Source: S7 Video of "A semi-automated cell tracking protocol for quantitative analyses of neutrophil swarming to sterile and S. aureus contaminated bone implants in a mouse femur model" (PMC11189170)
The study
The authors image the femoral bone marrow of live, anaesthetised mice next to a titanium pin, sterile or contaminated with MRSA (USA300), by two-photon microscopy through an implanted lens 2, 4 and 6 h after implantation. They develop a semi-automated way to track moving cells.

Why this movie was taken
It is used to examine how the tracking handles individual cells. Catchup mice have tdTomato-expressing neutrophils (red). Single panel: a 2D projection of a 60 µm deep stack. Coloured circles are tracked spots and coloured lines their tracks; the colour code is not stated. Not every cell carries a track. Boxes labelled Inset mark regions the authors chose. The protocol is one stack every 30 s for 30 min (60 frames here); no clock is shown. Which pin and which hour after implantation are not stated for this movie. Scale bar 100 µm.

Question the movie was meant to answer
How do neutrophils move and lie relative to one another over time, especially in the boxed regions, and how well do the tracks follow individual cells?

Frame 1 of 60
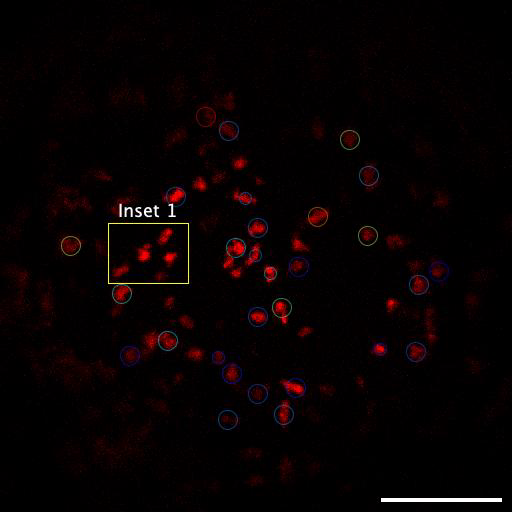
The marrow beside the titanium pin is both a store of neutrophils and, here, the injured tissue they respond to. Catchup mice drive tdTomato from the Ly6G locus, so the signal marks maturing and mature neutrophils; stroma, vessels, other blood cells and any bacteria are present but unseen. In other work, CXCL12–CXCR4 signalling holds neutrophils in marrow. Damage products, bacterial formyl peptides and chemokines set them crawling by actin-driven protrusion, and responding cells can release LTB4 that recruits neighbours into a swarm. Drilling injures marrow even with a sterile pin, so motion alone would not reveal infection. The test here is which cells move, whether they move together, and whether tracks keep their identities.

At the start, the neutrophils are scattered singly and in small loose groups, with no dense swarm. Many are compact, about 10–15 µm across, while some are elongated or lobed, which could mean a polarised crawling cell or two cells overlapping in the projection. Inset 1 holds four bright neutrophils and a fainter one, distinct and untracked; the tighter central group will be harder to separate. Fainter cells toward the periphery probably lie deeper or are imaged less efficiently, so brightness is not a measure of activation. One frame cannot show who is migrating.

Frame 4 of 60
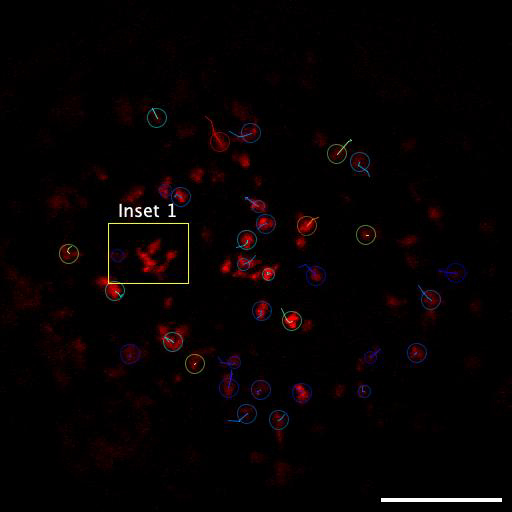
The neutrophils are crawling individually, and in Inset 1 they have begun to draw together. Over about 90 s the fastest tracked cells move roughly 20 µm, near 15 µm/min, a brisk pace for amoeboid crawling, while others barely shift. Their headings differ even between neighbours, so marrow drift cannot explain the motion, and there is no field-wide convergence.

In Inset 1, the separate cells stretch toward one another and end as a branched, apparently touching group, while the cell at the box's lower-left edge leaves. Elongation suits actin-driven protrusion at a leading edge. A short-range attractant such as LTB4 might draw them together, but chance encounter, or overlap at different depths in the projection, fits too.

The central cells also lengthen and crowd. The Inset 1 group remains essentially untracked; one new spot lies on faint signal beside it. Two tracked cells below the centre come close and then part, with plausible paths, though their identities are less certain there.

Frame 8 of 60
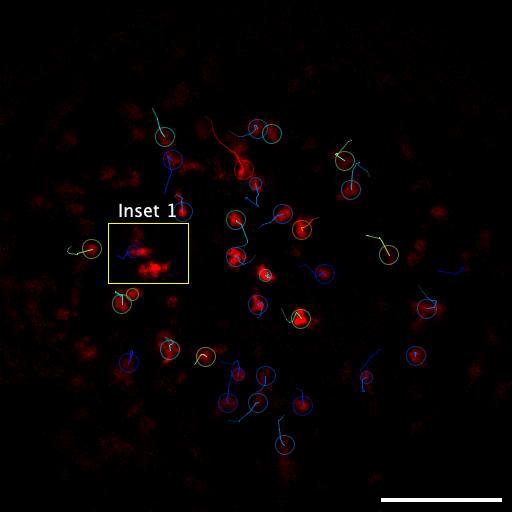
The Inset 1 neutrophils are regrouping rather than building a single growing swarm. Over two minutes the branched group separates into two, and the lower cells shorten their extensions and pack into a bright mass about 25 µm across. That is too wide for one compact neutrophil, so it is probably several cells in contact, or stacked in depth. The faint tracked cell advances about 14 µm to the upper group, which would suit local attraction, but one arrival is weak evidence.

The central crowd likewise draws into two compact bodies as the thin bridge between them disappears, probably by cells retracting their trailing or leading ends. Elsewhere neutrophils keep crawling in different directions, some turning sharply.

The long, persistent track above centre, still near 15 µm/min, runs into an untracked neighbour, so its identity is now uncertain. The lower Inset 1 mass remains untracked, and one faint cell at the far side loses its spot, probably as its signal weakened.

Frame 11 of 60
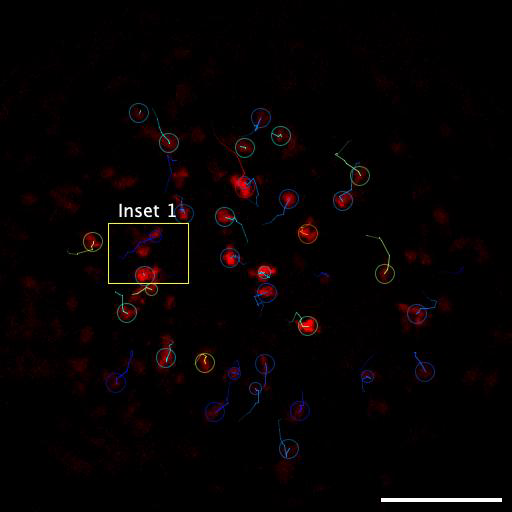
The Inset 1 neutrophils are loosening again, so their contacts are brief, with no growing swarm. The lower mass divides into a bright rounded cell and a dimmer neighbour, supporting the view that it held at least two cells. The faint cell that reached the upper group goes on past it, about 20 µm in 90 s, while a brighter body stays behind. That weakens the case for its attraction to the group, although the spot could have switched cells during the overlap. A small cell from just below the box meanwhile crawls about 16 µm toward the lower pair, so recruitment remains possible.

Above the centre, two tracked neutrophils meet and their spots now nearly coincide on one bright mass, through contact or overlap in depth; which track follows which cell is uncertain. Two central cells also close up, one spreading sideways.

The lower Inset 1 cell gains a track, while a fading cell right of centre loses its spot, probably by leaving the well-imaged depth.

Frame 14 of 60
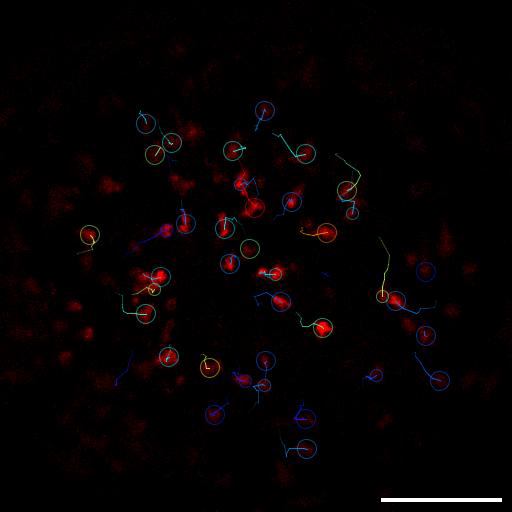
The neutrophils that met are separating, so these contacts look like brief encounters between crawling cells, with no sign of stable swarm assembly. Above the centre, the merged mass resolves into two cells about 20 µm apart, joined by a thin strand, probably a retracting tail. One track carries on in its original direction, but ends near where the other cell came from, so crossing paths and swapped identities fit equally well. The central mass I described as one cell spreading sideways also divides, so it was probably two overlapping cells; its single spot goes with one half.

In the former Inset 1 region, the upper pair parts fully, while the lower pair and small neighbour stay together. On the right, two tracked cells close from about 40 to 11 µm, so new encounters continue. Several cells move 14–16 µm the same way, and the tracked cells as a group shift about 5 µm, roughly half the typical movement in this interval. Slow marrow drift or a shared bias therefore probably contributes, although near neighbours that stay put or oppose it must be moving on their own. New spots appear on faint cells.

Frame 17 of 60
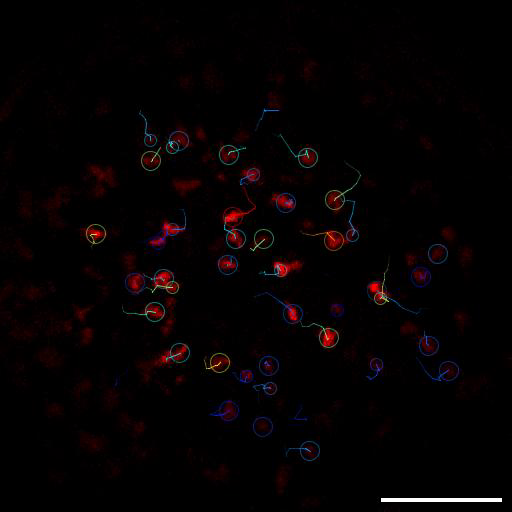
The neutrophils keep exchanging neighbours, still without building a swarm. The pair that separated above the centre is now about 40 µm apart. The lower member turns sharply, crawls about 20 µm in 90 s and comes up against another cell that has itself moved 12 µm. A cell that leaves one contact and soon enters another suits exploratory crawling; a weak local cue remains possible.

In the former Inset 1 region, the faint cell that passed through the upper group now meets a new partner, a tracked cell that had come down from above the box. They touch and move about 12 µm the same way, one behind the other, so they may share a path or cue. The lower group opens: the small cell passes the bright one and the other neighbour draws away, further weakening the case for recruitment.

On the right, the two closing cells overlap, then a bright cell emerges without a spot while the other spot stays on dimmer signal beside it, so tracking is interrupted at contact and identities are uncertain. The central pair shifts about 14 µm, but its spot goes from the leading to the trailing body, probably an identity swap.

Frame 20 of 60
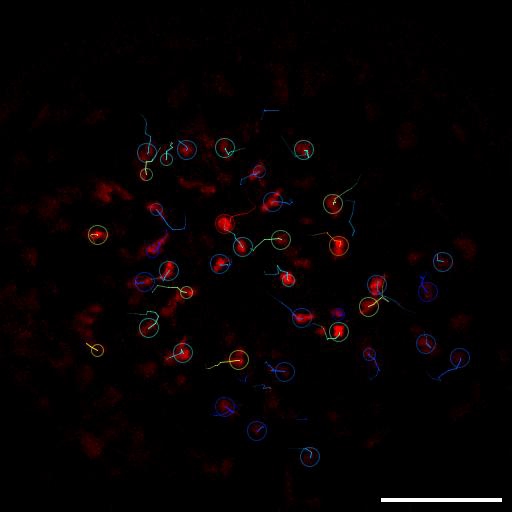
The neutrophils are mainly disengaging, so the earlier contacts again prove short-lived and no swarm is growing. In the former Inset 1 region, the upper pair stretches apart: the upper cell crawls about 21 µm in 90 s, its neighbour much less. A thin strand briefly spans the gap, probably a trailing tail later pulled in. This ends the shared heading I noted and makes a lasting common cue less likely. The small lower cell also keeps moving away, and the recent contact above the centre opens from about 18 to 24 µm.

Below and right of centre, one cell elongates toward two others that have closed to about 15 µm, a possible new encounter. Speeds and headings still differ between neighbours.

On the right, the bright cell carries a spot again, linked to an earlier path, and the pair is now about 19 µm apart. Two cells passing each other fits, but swapped identities remain possible. Centrally, the spot stays on the bright cell while its untracked partner fades, probably leaving the well-imaged depth.

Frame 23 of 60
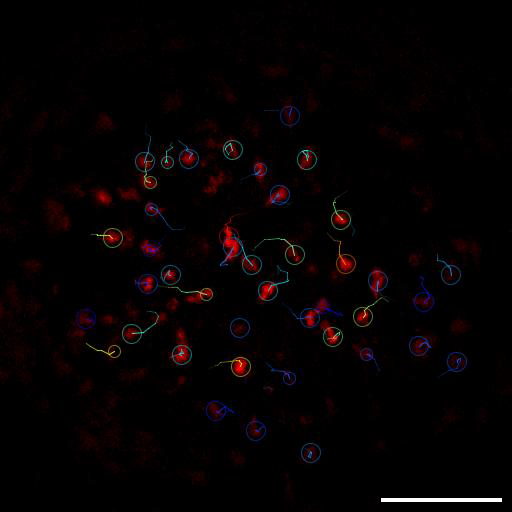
The neutrophils keep exchanging partners while crawling, and still no cluster holds or grows. The cell just below and right of the centre shows the crawling cycle: after a pause it pushes a bulge to one side, the body follows, and the end left behind draws in, a turn and an advance of about 19 µm in 90 s. This fits leading-edge actin protrusion, with myosin contraction probably pulling up the rear.

In the former Inset 1 region, the stretched upper cell rounds up and the small lower cell moves another 17 µm away. The possible encounter below and right of the centre reshuffles: one of the close pair crosses toward the elongated cell, leaving its first partner. On the right, the passing pair opens from 19 to about 32 µm.

Above the centre, one untroubled track suddenly jumps about 12 µm onto the elongating bright cell. A rapid approach is possible, but one stretched cell carrying two spots fits too.

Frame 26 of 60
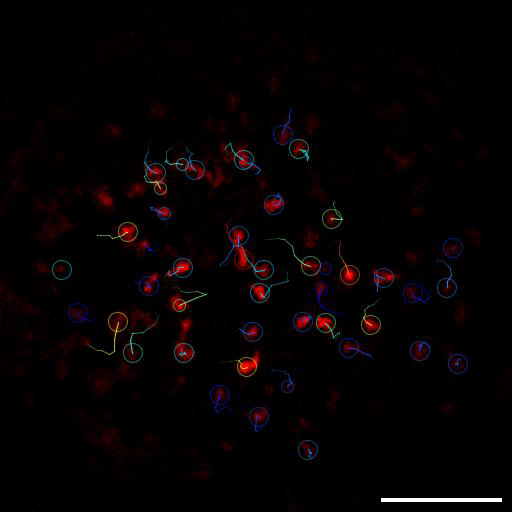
The neutrophils keep making passing contacts, though those in the upper part of the field now show a faint inward bias. Several upper-left cells crawl about 10–13 µm toward the centre while some on the opposite side come the other way, so marrow drift does not explain it. A shared cue is possible, but one bright cell among them barely moves and others near the centre head outward, so this is not yet convergence.

Above the centre, the stretched mass rounds up, lengthens again and parts into two bodies about 18 µm apart. Two cells now looks likelier than the single stretched cell I offered. Their spots have exchanged order, by true crossing or an identity swap. Farther up, two tracked cells close from 28 µm until they overlap, a fresh encounter.

Left of centre, a spot doubles back about 24 µm, including some 16 µm in 30 s. That is too fast for most cells here, so it probably jumped to a trailing neighbour.

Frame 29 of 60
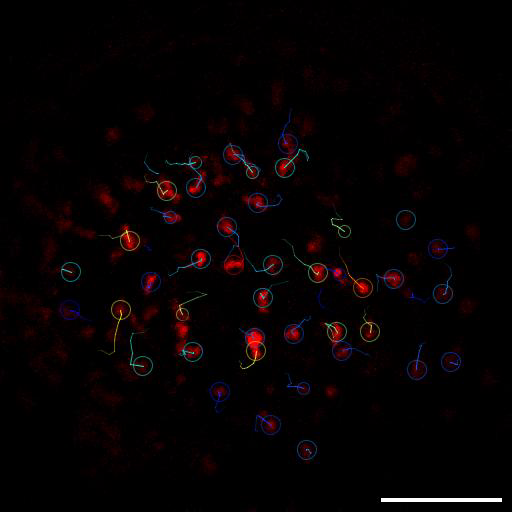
The neutrophils are still trading contacts, now with a clear approach below the centre. There, the brightest cell extends a protrusion toward its upper neighbour, then its body follows about 15 µm in 90 s, closing the gap from 29 to 11 µm. This fits actin-driven leading-edge advance, and attraction is possible, but the neighbour moves only about 5 µm. The brightest signal now lies under the neighbour's spot, so overlap makes both identities doubtful.

Other partners part. The pair above the centre opens from about 21 to 31 µm, and its lower cell changes from lengthwise to crosswise elongation, probably repolarising. The overlapping pair farther up re-emerges 22 µm apart; its tracks imply crossing, though one spot now sits on faint signal.

The inward bias persists in some upper cells, one moving 19 µm, but several central cells head outward, so convergence remains unsupported. At upper left, one spot vanishes as its bright cell apparently passes to the neighbouring spot.

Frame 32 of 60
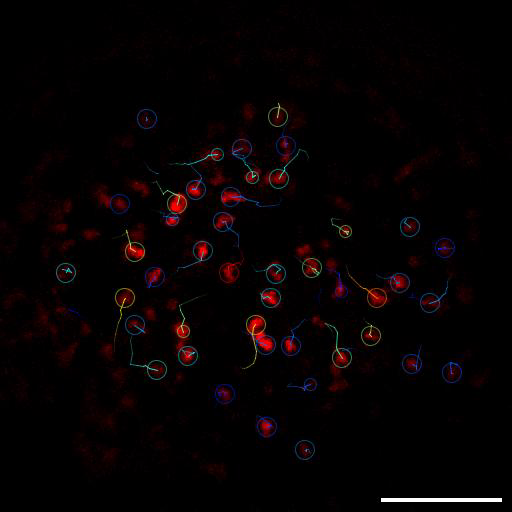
The neutrophils slip past one another rather than accumulating, so the encounter below the centre again looks transient. The tracks take the approaching cell about 21 µm past its neighbour, through overlap and out the far side, leaving two bodies still touching but 18 µm apart. A brief protrusion on the far side fits a cell squeezing by. Equally, the neighbour may have moved ahead while the spots swapped.

Above the centre, a long cell crawls about 22 µm in 90 s with its body leading and a tail behind, a polarised shape. It heads away from the centre, and the inward bias in the upper field fades. The earlier pair there opens to about 43 µm. At upper left, a bright cell brushes one neighbour, then comes up beside another.

Below and right of the centre, one spot vanishes as another shifts 13 µm in 30 s toward its place, probably a merger or swap.

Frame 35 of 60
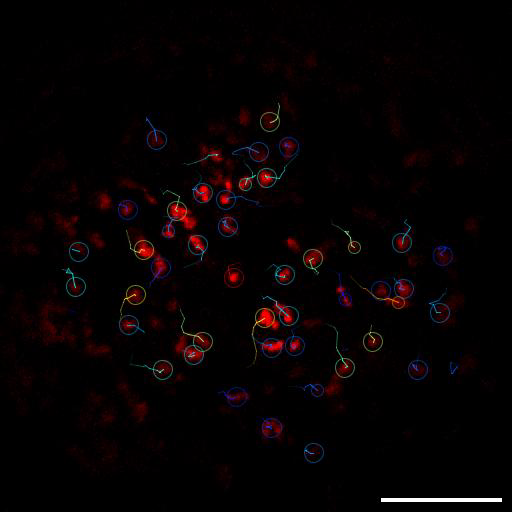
The neutrophils below the centre now form a loose group of four, the nearest thing yet to local gathering, though they are still exchanging contacts. A cell from above crawls about 21 µm in 90 s, first coming up against the brightest cell, then running alongside it with signal bridging them. Meanwhile the brightest cell's earlier contact opens from 18 to 25 µm, and that former partner elongates sideways until it almost meets its other neighbour. A short-range cue could hold cells here, but partner exchange in a crowded patch fits as well.

At upper left, the bright mass extends and develops a second, untracked lobe, either a protrusion or, more likely, a second cell emerging from overlap.

Many cells also shift about 5 µm the same way, so slight marrow drift may contribute, but the longest and opposing movements need active crawling.

On the right, a track runs on toward a neighbour while a new spot appears on dim signal behind it, probably an identity swap. Near the top, another spot drops although signal remains.

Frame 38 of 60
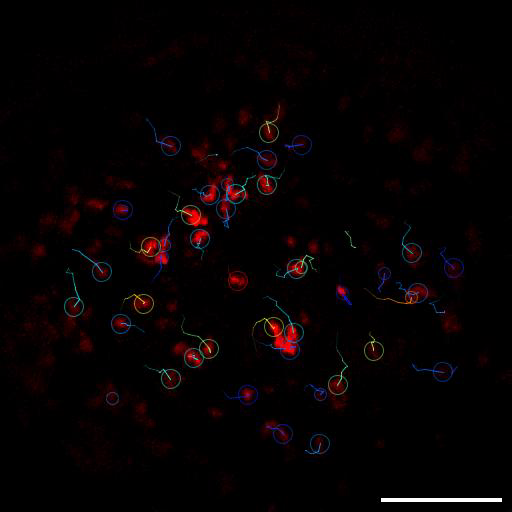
The neutrophils are now gathering in several places at once, the most concerted clustering so far. Below the centre, the loose four close into a bright mass about 28 µm across: the upper two advance 10–15 µm and the lower pair meets. Above the centre, four tracked cells spread over roughly 35 µm draw within about 22 µm, and left of them three converge. Simultaneous convergence from differing directions favours local cues, perhaps LTB4 from the cells themselves, over drift. But overlap in depth could exaggerate it, earlier groups dissolved within minutes, and many cells elsewhere crawl alone, so a lasting swarm is unproven.

Contact again costs identity. In the lower mass two spots become nearly indistinguishable, and the brightest signal falls between spots. Right of centre, two tracks close from 27 to about 4 µm, yet an untracked cell remains near one starting point, so a spot probably switched to its neighbour. At far right, a spot drops while signal persists.

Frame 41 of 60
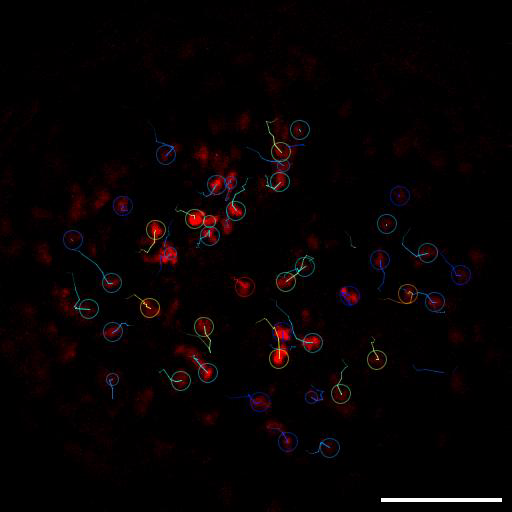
The neutrophils are dispersing again, so the clustering seen in several places was transient, which weakens my case that local cues were drawing cells together. Below the centre, the bright mass opens within 90 s: one tracked cell moves about 17 µm outward, while two bright bodies remain, now about 21 µm apart. One track implies a cell pushed some 26 µm through the mass, but its spot may instead have switched to the lower cell when that cell's own spot vanished.

Above the centre, one cell crawls about 15 µm away from its upper companions, toward the brighter group beside it, so one gathering loosens while cells stay close in another. On the left, one of the converging cells heads about 15 µm out, leaving an irregular mass with a single spot.

The overlapping pair right of centre opens to about 20 µm, suggesting passing cells, though identities remain uncertain. Active crawling with brief contacts still fits best.

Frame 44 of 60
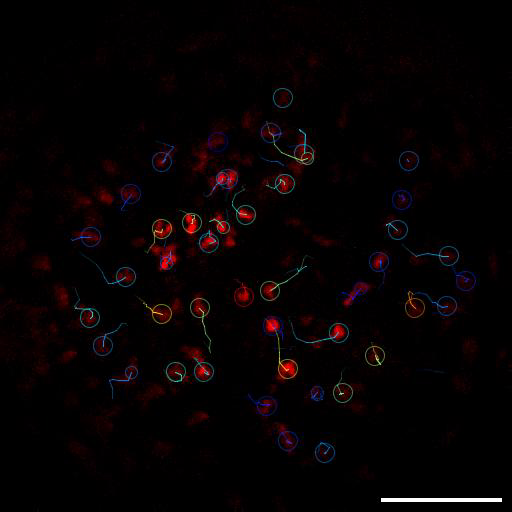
The neutrophils continue to disperse, especially below the centre, so that earlier crowd did not mature into a stable swarm. Over 90 s one bright cell crawls about 23 µm outward, its two former companions move roughly 10 µm in opposite directions, and the gap between those two widens from about 21 to 38 µm. Departure on different headings needs active crawling and suggests that any attraction was brief or weak.

Above the centre, the small tracked cell moves about 13 µm from its bright neighbour, but the pair just above it closes until its spots overlap and exchange order, through crossing or an identity swap. The irregular mass on the left persists, with its lobes rearranging, so some contacts last longer than others.

Right of centre, a bright body stretches to about 24 µm, either one polarising cell or two separating. Farther up, two spots converge, one of them stepping some 17 µm in 30 s as the dimmer signal it marked fades. That cell may have dashed into a real contact, or it may have left the well-imaged depth while its spot switched to the brighter cell.

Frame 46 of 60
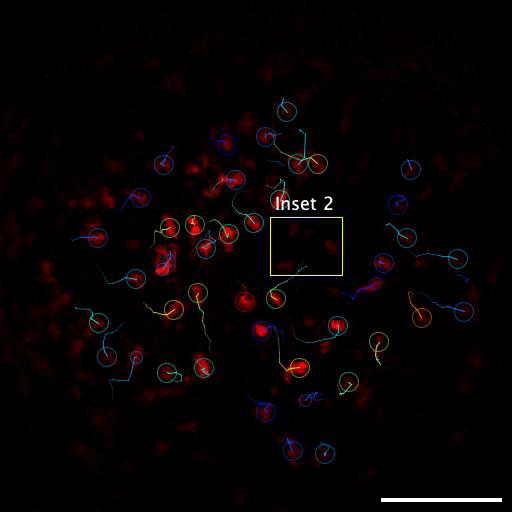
The neutrophils are still spreading apart, and none settle into a swarm. Below the centre, the brightest cell stretches away from its former partner, then its rear draws in as the body moves about 10 µm in 60 s. The partner leaves the other way, opening the gap from 38 to about 44 µm. Right of centre, the stretched body advances roughly 13 µm as a unit, favouring one polarised cell over two separating.

Inset 2 contains several faint, separate neutrophils without tracks. They may lie too deep or be too dim to detect, but the authors' matching movies leave out cells displaced less than 16 µm, so a missing track could also mean a slow or briefly followed cell.

Many cells shift about 6–8 µm the same way, consistent with drift or a shared bias, but several move up to 14 µm on other headings.

The two upper spots that met now separate to about 16 µm, each on its own signal, so a genuine passing contact is the likelier reading. Just above the centre, one of two overlapping spots vanishes while trailing signal remains, another identity lost at contact.

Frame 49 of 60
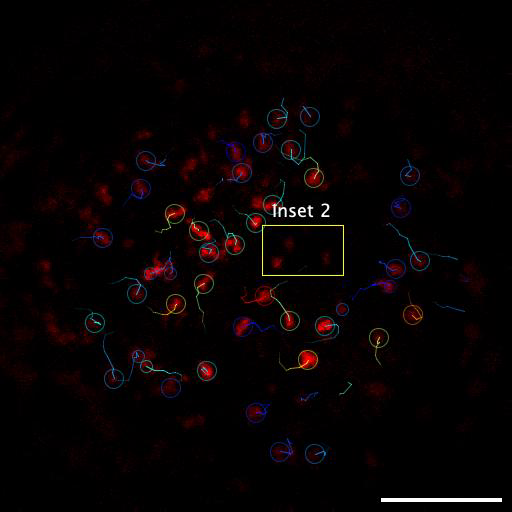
The neutrophils continue to exchange places without swarming, and below the centre one moves into the space another has just left. Over 90 s the departing cell crawls about 22 µm outward while the other turns and advances about 16 µm behind it. A shared cue or easy path is possible, but their gap still widens slightly. The bright cell beside them bends into a crescent, then compacts after moving about 15 µm the opposite way, as a repolarising cell might, and is now about 60 µm from its former partner.

The left mass stretches crosswise, with two spots now 17 µm apart, so it probably contains at least two cells. The upper pair opens from 17 to 30 µm, strengthening the case for a passing contact. At the lower left, another pair closes from about 28 to 11 µm.

In Inset 2 the faint neutrophils shift and one brightens, perhaps by rising into better-imaged depth, yet none gains a spot. Several dim cells on the right and below lose theirs, probably as their signal fades. Cells without tracks may be undetected or simply have moved too little to be kept, so the tracked set is a selected sample of movers.

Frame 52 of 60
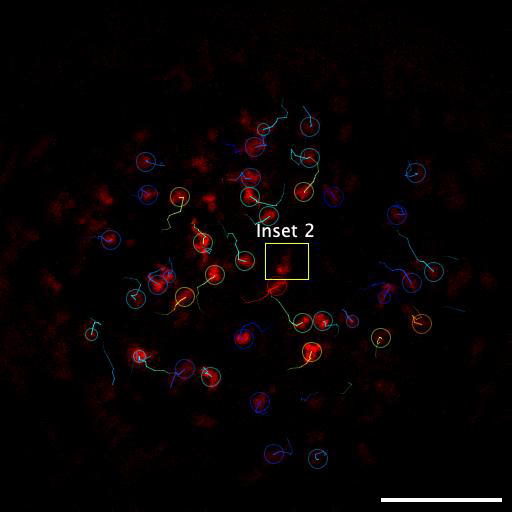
The neutrophils keep forming new contacts, now around Inset 2 and below the centre, but no durable swarm appears. In Inset 2, two faint cells close from about 18 µm until their signals nearly join, while the third fades, probably leaving the well-imaged depth. The tracked cell below the box elongates and crawls about 14 µm toward them. A local cue could draw them together, but overlap in depth or chance encounter fits too. This cell had seemed to follow another, and its turn makes a lasting shared cue or path less likely.

The cell it followed comes up beside a bright neighbour, their gap halving from about 29 to 16 µm.

Contact still costs identity. Left of centre, two bodies draw into one elongated mass and one spot disappears; at lower left, two spots nearly coincide. Just above the centre, a spot shifts about 14 µm in 30 s onto a bright, previously untracked neighbour, probably a switch.

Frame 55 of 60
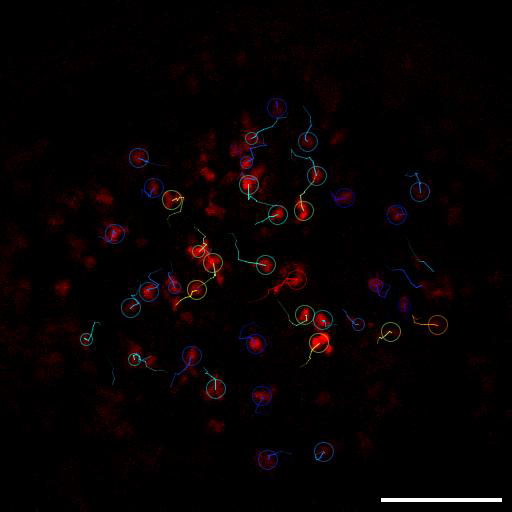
The neutrophils around Inset 2 crowd closer, but the new contact looks more like streaming past one another than a stable swarm. The tracked cell that was below the box elongates and crawls about 17 µm in 90 s into the former boxed region, meeting the faint cells there. Their combined signal briefly curves like a hook, then stretches into a streak under one spot, so one track probably stands for several cells or a cell with a long tail. A cell from the left advances about 17 µm in roughly the same direction, which fits a shared cue or easy path.

Below the centre, the brightest cell closes on a neighbour from about 27 to 19 µm and gains an untracked lobe, either a protrusion or a second cell emerging.

Left of centre, the mass opens into two lobes. A spot from below shifts onto one while signal stays behind, probably a swap. Above the centre, one of two touching cells loses its spot although signal persists. Headings elsewhere remain mixed.

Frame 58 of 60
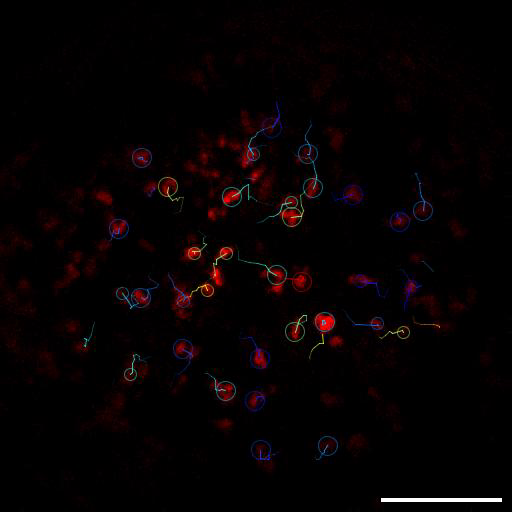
The neutrophils keep sorting into brief contacts and partings, still with no lasting swarm. In the former Inset 2 region, the streak breaks into two bodies about 20 µm apart, so it probably held at least two cells rather than one with a long tail. The leading body keeps the spot, while the trailing one, untracked, meets the cell arriving from the left.

Below the centre, the brightest cell crawls about 17 µm into its neighbour, and their two spots become one on a single bright mass. The lobe it had gained stays behind as a separate untracked body, favouring a second cell over a protrusion. A third cell leaves about 16 µm the other way, so any attraction is not shared by the group.

Above the centre, two cells close from about 22 to 12 µm. Left of centre, the mass opens into three bodies, with the lowest untracked. Several upper and lower cells move inward, but central ones head outward, arguing against drift or field-wide convergence.

